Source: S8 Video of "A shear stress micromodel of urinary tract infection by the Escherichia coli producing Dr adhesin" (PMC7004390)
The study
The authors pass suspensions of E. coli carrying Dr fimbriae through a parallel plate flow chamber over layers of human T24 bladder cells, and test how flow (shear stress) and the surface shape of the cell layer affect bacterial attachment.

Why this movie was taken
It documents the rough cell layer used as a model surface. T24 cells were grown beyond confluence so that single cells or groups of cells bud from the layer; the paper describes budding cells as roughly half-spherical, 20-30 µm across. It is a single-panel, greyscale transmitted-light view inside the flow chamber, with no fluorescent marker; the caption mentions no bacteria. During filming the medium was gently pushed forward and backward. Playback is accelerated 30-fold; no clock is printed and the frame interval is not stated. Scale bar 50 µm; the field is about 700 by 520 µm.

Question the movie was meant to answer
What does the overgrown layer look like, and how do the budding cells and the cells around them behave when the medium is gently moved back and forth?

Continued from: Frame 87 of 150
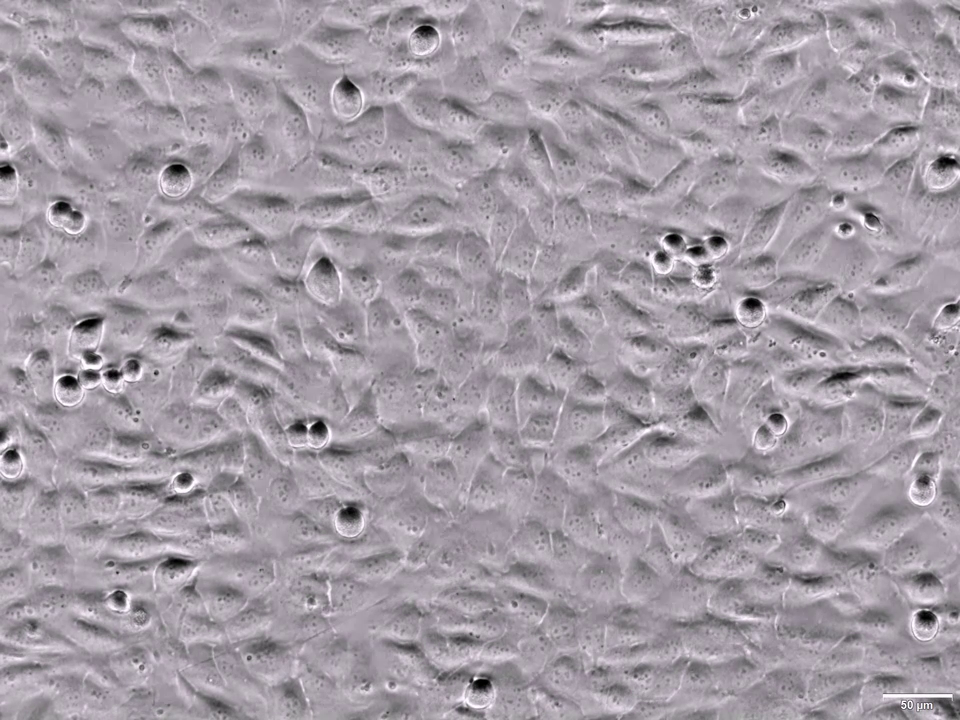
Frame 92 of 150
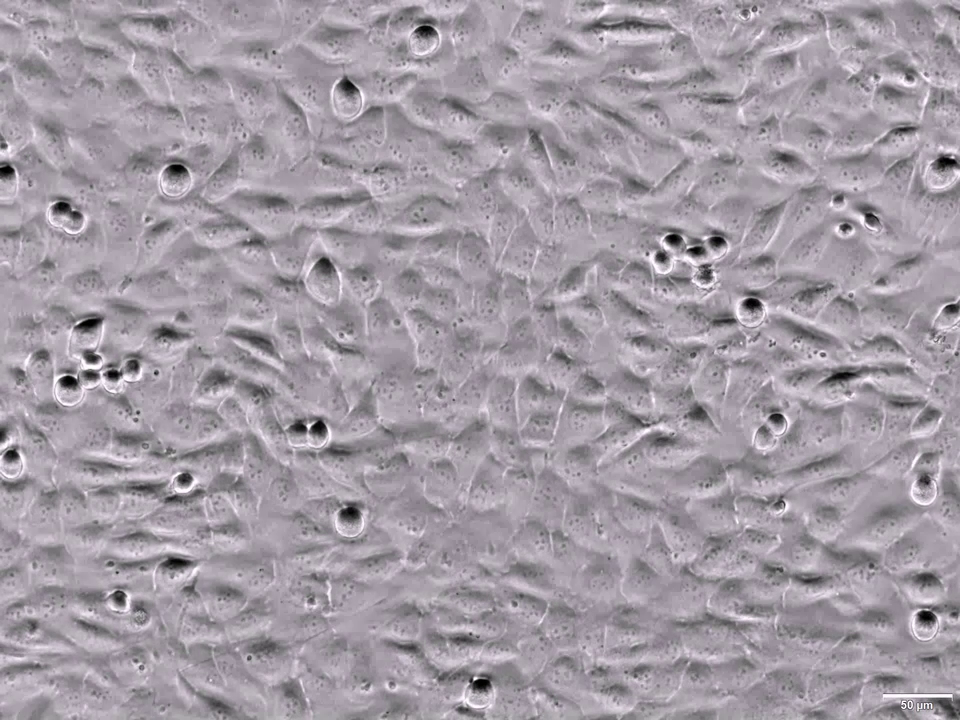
The loosely held bud is still almost at rest, but it ends this interval with a slight sideways shift of about 1 µm. It holds its place through most of the interval and moves only around the last frame step. The body comes closer to the side where it meets the small projections, while the flattened neighbour stays put. That could be a small pivot on the tether as the medium begins to move again. However, the shift is at the limit of what can be resolved here and far smaller than the 3-4 µm swings, so it is not yet a clear response to flow. Its round outline and dark cap persist, with no sign that the contact is failing.

The nearby pair, the large single bud and the cluster with the ragged, probably dying cell keep their positions, and the sheet stays closed. Any drag acting now is too weak to visibly move these better-anchored cells.

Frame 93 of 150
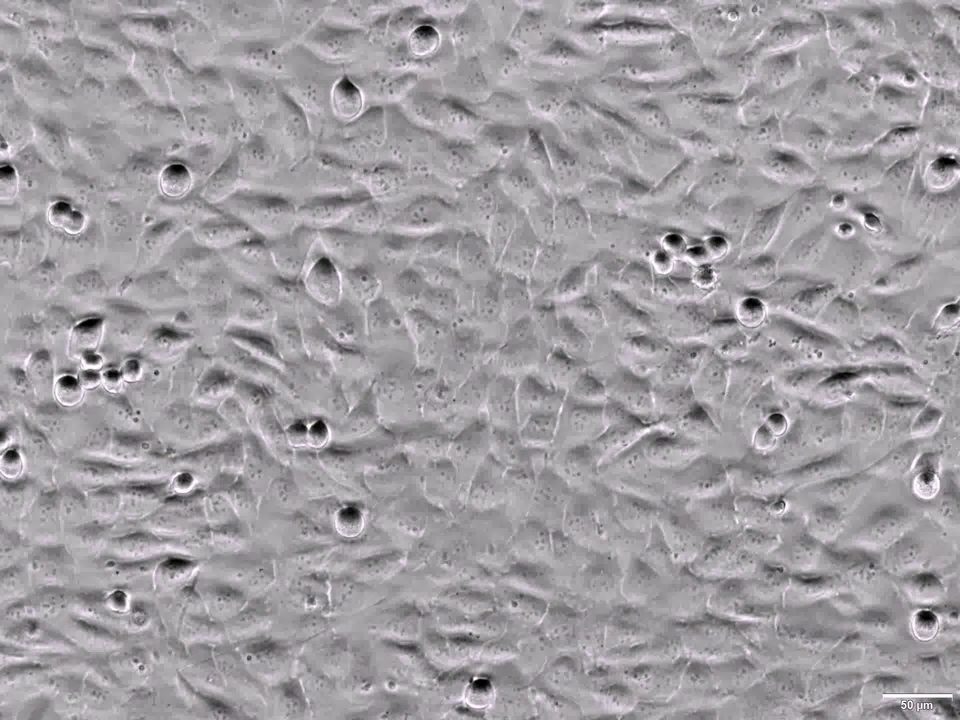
The quiet period ends as a push of medium makes the loosely held bud lurch about 5 µm, mostly toward its flattened neighbour and partly sideways, in a single frame step. This is more than a quarter of its diameter. In the same step the granules that had rested on a nearby flat cell during the pause are largely swept off, and a dark granule at that cell's margin jumps about 10 µm toward the same side as the bud. Debris and bud moving together make drag the likeliest cause; cortical contraction would rarely act this abruptly, and the bud stays round and the same size.

The direction resembles the bud's first jump toward the neighbour, so the tether probably yields in several directions. The bud's shaded upper part moves with the body and now overlaps the neighbour's margin, so the upper contact is not a fixed hinge; the anchor may be a stalk hidden beneath the body. Its thicker bright rim could mean that it has tilted or risen slightly.

The nearby pair, the large single bud and the cluster with the ragged cell do not visibly move, so their anchorage is stiffer, at least to this push.

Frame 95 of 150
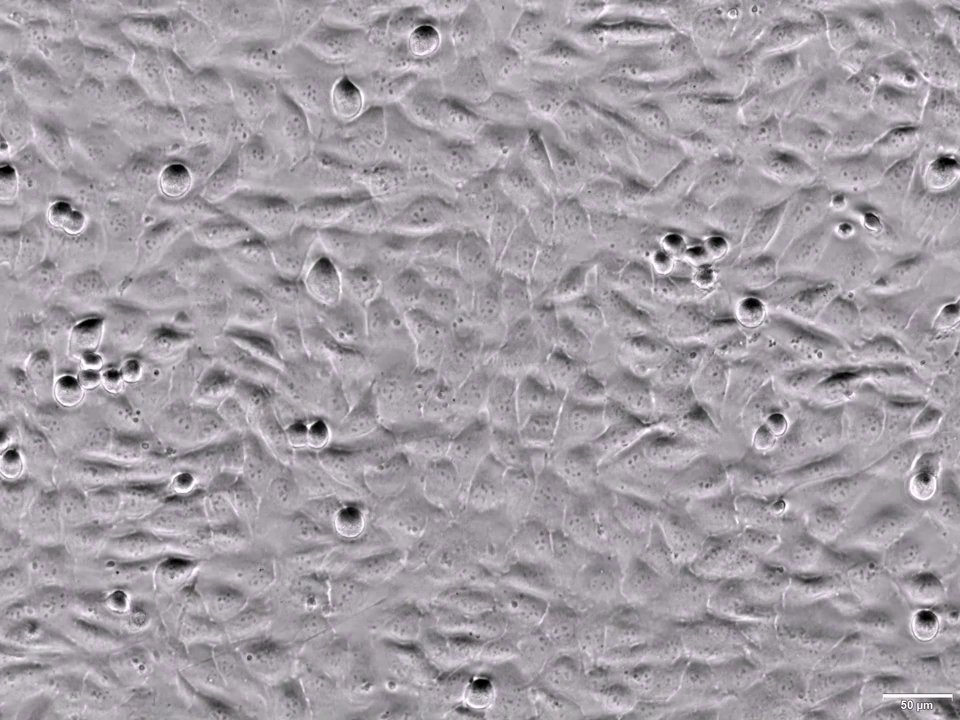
The loosely held bud keeps swinging after its lurch. It barely moves in the first half of the interval, then shifts about 3 µm sideways in one frame step, while overall slipping back less than 1 µm from its flattened neighbour. Because it recovers so little of the lurch, this is not simple elastic recoil to its rest position. A change in the drag's direction or strength, letting the tethered body settle at a new angle, fits better. The shift coincides with a tone change across the image, but the neighbour stays in register, so the displacement is probably real.

The bud remains round with a thick bright rim. Its shaded side looks more compact at the neighbour's margin; slight tilt could do this, though the tone change makes it uncertain. Movement in more than one direction supports a narrow, hidden stalk.

The nearby pair, the large single bud and the cluster with the ragged cell stay put, and the sheet remains closed.

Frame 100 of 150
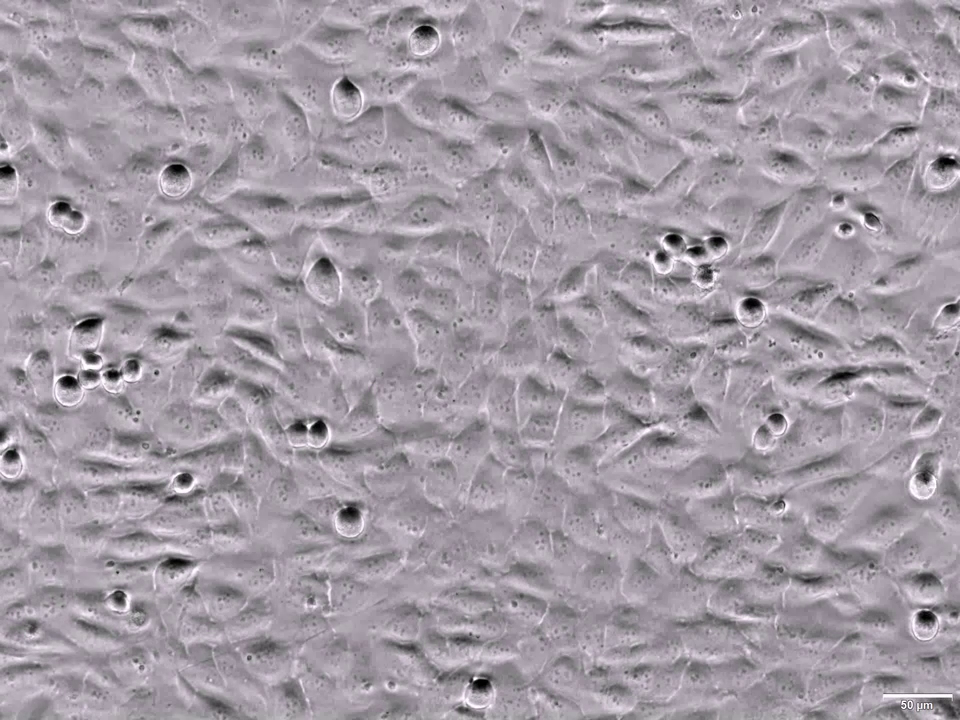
The loosely held bud is swaying again, about the position it took after the lurch. It swings about 3 µm to one side, comes partly back, goes out again by about 1 µm and returns nearly 3 µm in the last frame step, ending less than 1 µm from where it began. Repeated reversals of this size resemble the small sways seen before the quiet period, so renewed to-and-fro drag on a compliant stalk is the likely cause. Through all of this the bud stays about 4 µm closer to its neighbour than during the pause. That could mean that its anchor has slipped, or that the contact has settled at a new angle.

The bud's upper rim now shows as a thin arc crossing the neighbour's margin, which suggests that the bud overlies that cell.

The nearby pair, the other single buds and the clusters stay in place, and the sheet remains closed, so the response is still confined to this weakly anchored cell.

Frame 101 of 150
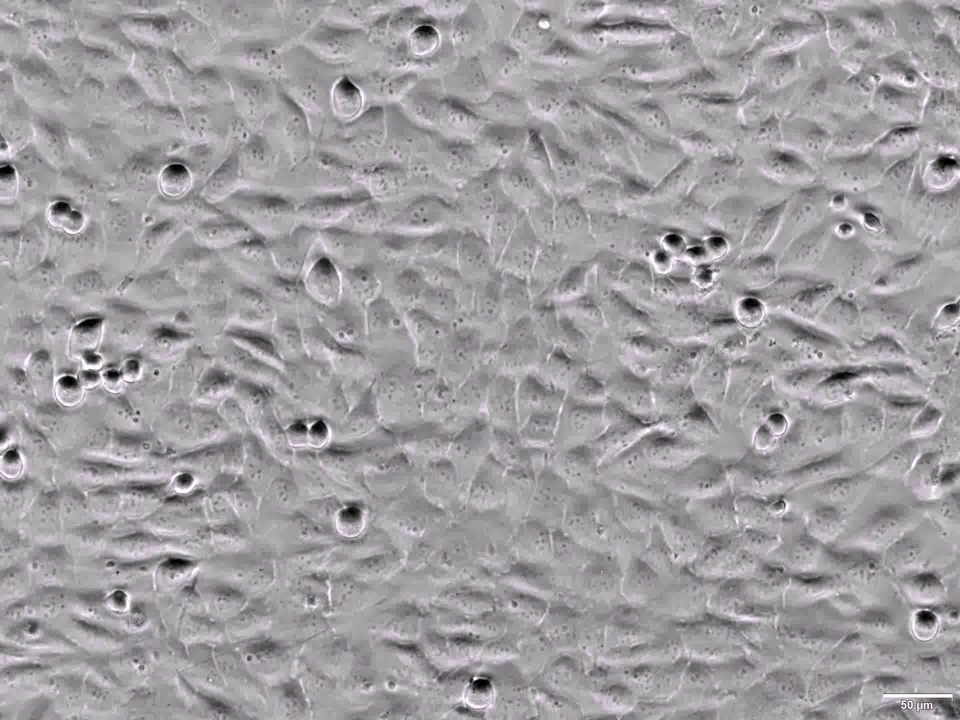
A sudden, strong push has thrown the loosely held bud off its usual place: within one frame step its round body and thick rim are gone from beside the flattened neighbour. A dark patch like its shaded side now lies about 16 µm away, nearly one cell diameter and along the line of its earlier sideways swings, so this is probably the bud itself, blurred by motion and by video compression, which has also left a pale residue at the old site. Death or flattening back into the sheet would not remove an intact cell this quickly.

This frame cannot tell whether the tether has stretched or broken. A narrow stalk that gave way would let the bud leave with the flow, whereas an extensible one would hold it near and bring it back.

The neighbour stays put, and no bare gap shows, as expected if the bud sat above the sheet. A small bright body also appears far away, probably debris carried by moving medium. All other buds, pairs and clusters hold to within about 1 µm, so the same push does not visibly free them.

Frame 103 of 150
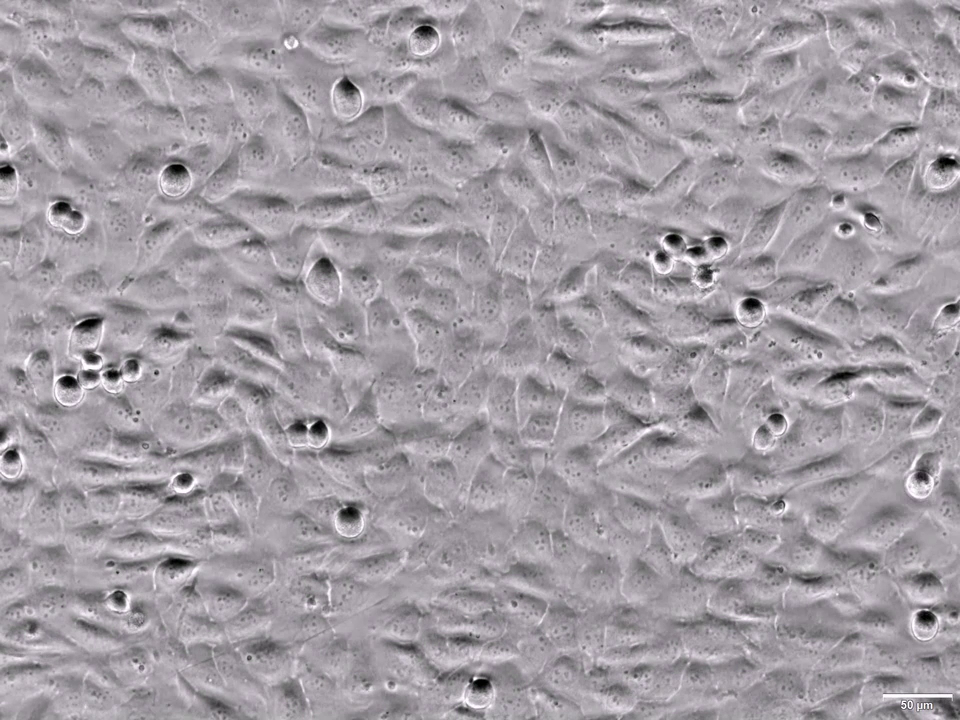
The loosely held bud is back beside its flattened neighbour, round and intact, so its attachment survived the push. From its displaced position it swings right past its usual place, by about 13 µm or three quarters of its diameter, then comes about 10 µm back in the next step. Swinging from one side to the other over roughly 30 µm without being lost means that the tether must be long and extensible, perhaps a membrane-and-cytoskeleton strand that stretches and recoils.

The small bright body far away, if it is the same particle throughout, travels roughly 125 µm in the direction of the bud's first return swing, then about 57 µm farther in the second step. The medium therefore moves that way and slows, while the bud, carried over with it at first, comes back against it, which fits elastic recoil of a tether better than flow alone.

With the bud swung aside, the flat cell beneath its usual place shows an unbroken margin, and the small projections lie along that margin. The other buds, pairs and clusters hold, and the sheet stays closed.

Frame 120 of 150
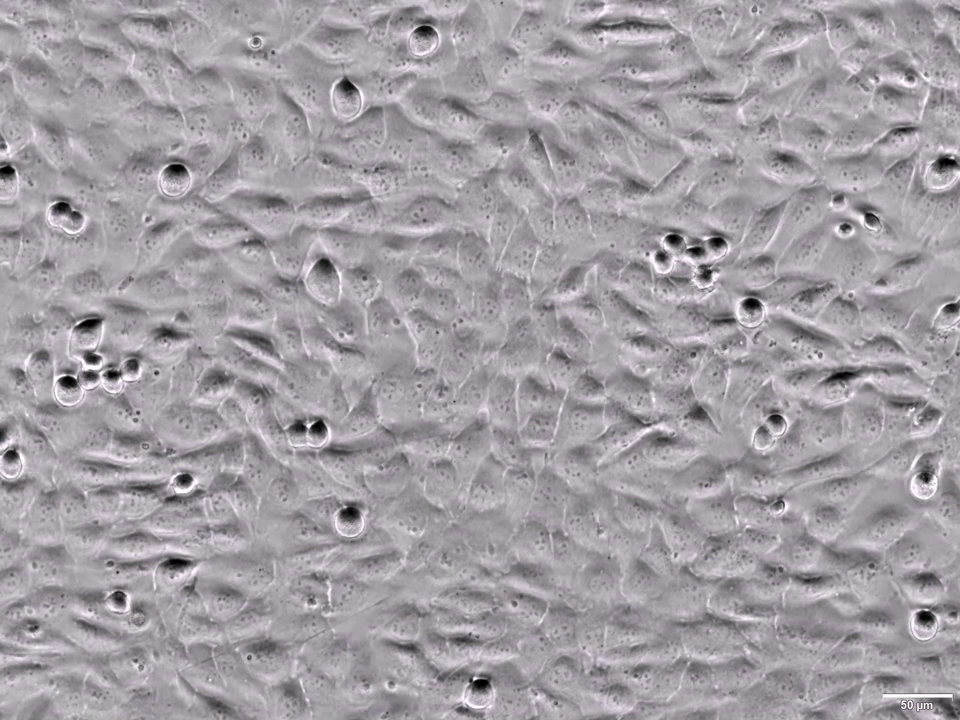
The loosely held bud is being dragged to and fro by the medium and held back by its tether, and a drifting particle shows both. Early in the interval the bud swings about 6 µm one way, 8 µm back and out again, while the bright body noted before, probably debris, shuttles 30-60 µm in the same directions. When the particle nearly stops, the bud still sways, but by only 2-4 µm. When the particle moves 35 µm back, the bud swings about 6 µm that way, and both reverse together again soon after. In nearly all the larger steps the two go the same way, the bud by a small fraction of the particle's travel. Cortical contraction could not coordinate the bud with distant debris, so drag is much the better explanation. Sways while the particle is almost still could be recoil, or flow that the frames miss.

The bud remains round beside its neighbour. At each swing away it uncovers the bright projections, which keep their place on the margin of the flat cell beneath.

Bright granules, probably debris, also arrive late over a nearby flat cell and shift position. The other buds, pairs and clusters hold under the same reversals, so their anchorage resists flow that moves this cell by half its diameter.

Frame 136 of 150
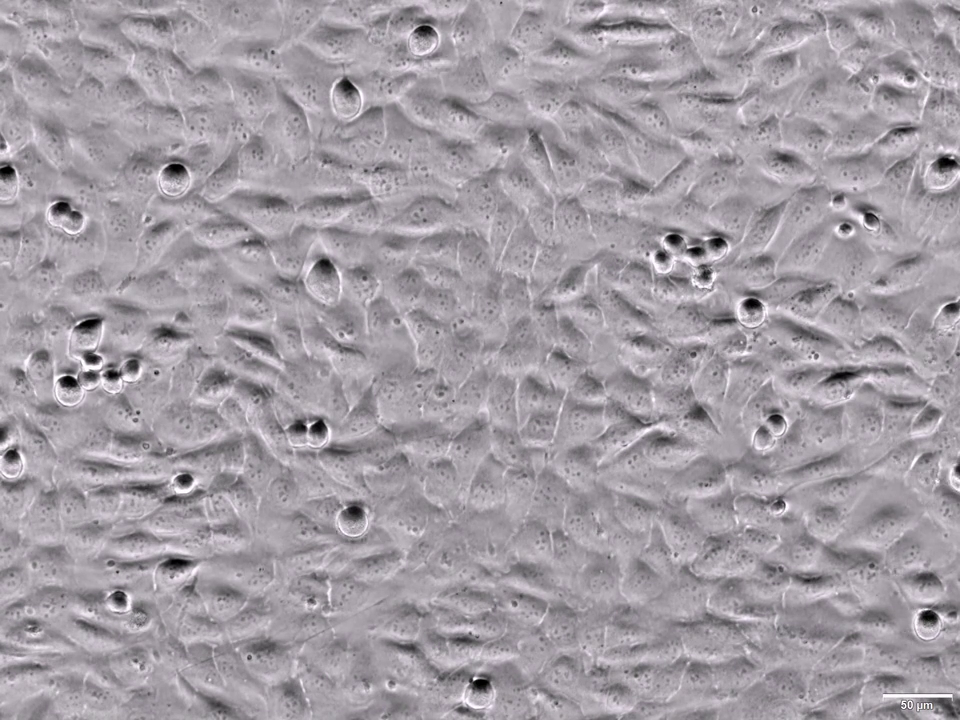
A strong push of medium carries the loosely held bud off its usual site. Its small sways are first broken by one wide swing of 5-8 µm, which it reverses in the next step. Near the end of the interval it moves nearly 30 µm the other way in a single step, well over its own diameter, and is now partly outside the field. The rim still in view looks intact. The tether may be stretched to its widest excursion or may have broken; since the bud came back from a similar displacement at frame 101, only its return or continued absence can decide. The drifting particle is swept about 70 µm and then lost from view at this time, so the medium is moving much faster than before.

The flat cell that the bud covered is now exposed, with nucleolus-like spots and a closed border, so the bud was overlying the sheet. The bright projections stay at that cell's margin and so belong to it.

Two other single buds now lean 2-3 µm the same way, the first clear yielding by better-anchored cells. Shared drag explains this more readily than independent contractions, and suggests graded adhesion. The pairs and clusters stay essentially in place, perhaps because they have broader contacts. The granules over the nearby flat cell are gone, probably washed away.

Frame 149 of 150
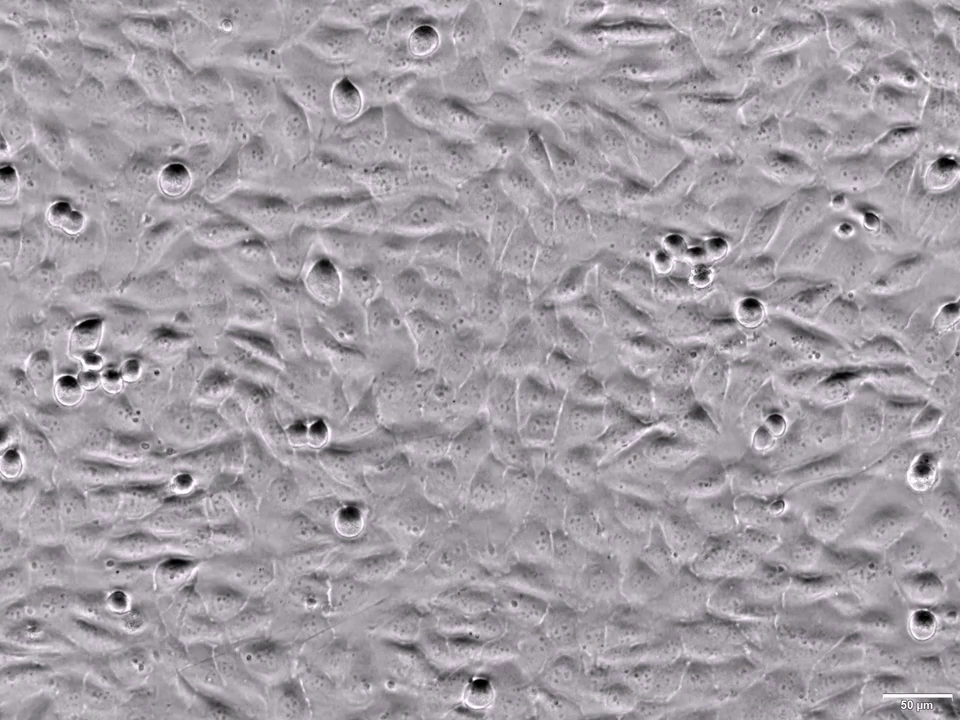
The loosely held bud is thrown out three times by the strong pushes and comes back each time, so its tether survives. From the edge of the field it first returns about halfway, is carried nearly 30 µm out again, comes most of the way back over the next two steps, and is then thrown out once more before returning to its neighbour in a single step. Over the same steps the drifting particle is swept across the medium, not always in the bud's direction, so flow and bud cannot be paired frame by frame here. Reversed flow may help to bring the bud back, but a free cell would hardly return to the same neighbour each time. The attachment is not visible; it must stretch by more than a cell diameter, as a drawn-out membrane strand could: rolling neutrophils form load-bearing membrane tethers up to 30 µm long (PMC4928115).

The return is not complete. The bud settles 5-6 µm farther over its flattened neighbour than before the push and shifts a few micrometres more, so its anchor may have slipped or the tether may remain drawn out. Its mottled, elongated look may partly be that cell's dark edge overlapping it and need not mean damage.

The two single buds that leaned come upright within a step and lean again, less, when the loose bud is thrown out. Their yielding is therefore elastic. The ragged, probably dying cell moves about 2 µm and does not recover, while the pairs and most clustered cells hold, the sheet stays closed and no cell is seen to detach.

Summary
Overgrown T24 cells form a closed sheet with rounded cells standing up from it singly, in pairs and in clusters. Protruding cells meet faster fluid than the sheet, so moving medium tests how well each is anchored. One bud was clearly loose. It swayed almost from the start: a jump of 2-3 µm toward its flattened neighbour (frame 6), a swing of 3 µm out and 4-5 µm back (12-13), then regular sways of 2-3 µm (20-52) and swings of 3-4 µm (53-65). Debris granules on a nearby flat cell mostly moved with it (35-54), and both were nearly still at 54-62 and 69-92. It lurched about 5 µm at 93 as granules were swept off, and at 101-103 swung about 16 µm one way and 13 µm the other. At 103-120 it swayed by up to 8 µm, mostly in step with a drifting particle. Stronger pushes threw it nearly 30 µm out three times (136-142); by 143 it was back. Two other buds leaned 2-3 µm and recovered.

Repeated return suggests an elastic tether, probably a membrane strand, though reversed flow may have helped and no attachment was visible. The bud did not return to exactly the same place: it ended roughly 10 µm farther over its flattened neighbour than at frame 1.

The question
The movie answers partly. It clearly shows the layer's form: a continuous sheet of flattened cells with rounded cells, the larger about 20 µm across, on top (frame 1). The behaviour is graded: one bud swings repeatedly (6-65, 93-149), two others lean slightly under the strongest pushes and come upright (136-143), and most pairs and clustered cells hold. The surrounding flat cells keep their borders, with no visible gap or confirmed cell loss. Granules (35-54, 93) and the particle (101-120) support to-and-fro flow as the cause, although under the strongest pushes debris and bud do not always move together, probably because flow reverses faster than the frames follow. Flow speed, shear stress, bud height and attachments cannot be read from this view, so anchorage strength remains unknown, as does true elapsed time.

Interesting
1. The loose bud survives excursions longer than its diameter. It may hang on a long, extensible membrane tether: rolling neutrophils form load-bearing tethers up to 30 µm long (PMC4928115), and a flagellate held by membrane nanotubules is dragged by flow and returns near its place when flow stops (PMC10032539). I am fairly confident it is tethered, but not of what the tether is. Membrane labelling with fast confocal imaging, or laser cutting of the strand, would test this.

2. The same bud ends about 10 µm over its neighbour, and most of this came in steps, at 93 and after 136, each during a strong push. Its anchor may have slipped, its tether may have stayed extended, or it may have partly rolled and re-adhered; flow still acting at the end could also explain it. The shift is clear, its permanence uncertain. Filming recovery after flow stops, with and without integrin- or cadherin-blocking antibodies, would separate these.

3. Buds differ in compliance. The two that lean 2-3 µm come upright within a frame step, whereas the ragged, probably dying cell creeps 4-5 µm beside its steadier cluster, partly during the strong pushes. Several other rounded cells creep by about 2 µm. Adhesion may weaken as cells die or round for division. I have low confidence in the cause. Calibrated shear steps with viability, caspase and mitotic markers would test whether cell state predicts movement or detachment.

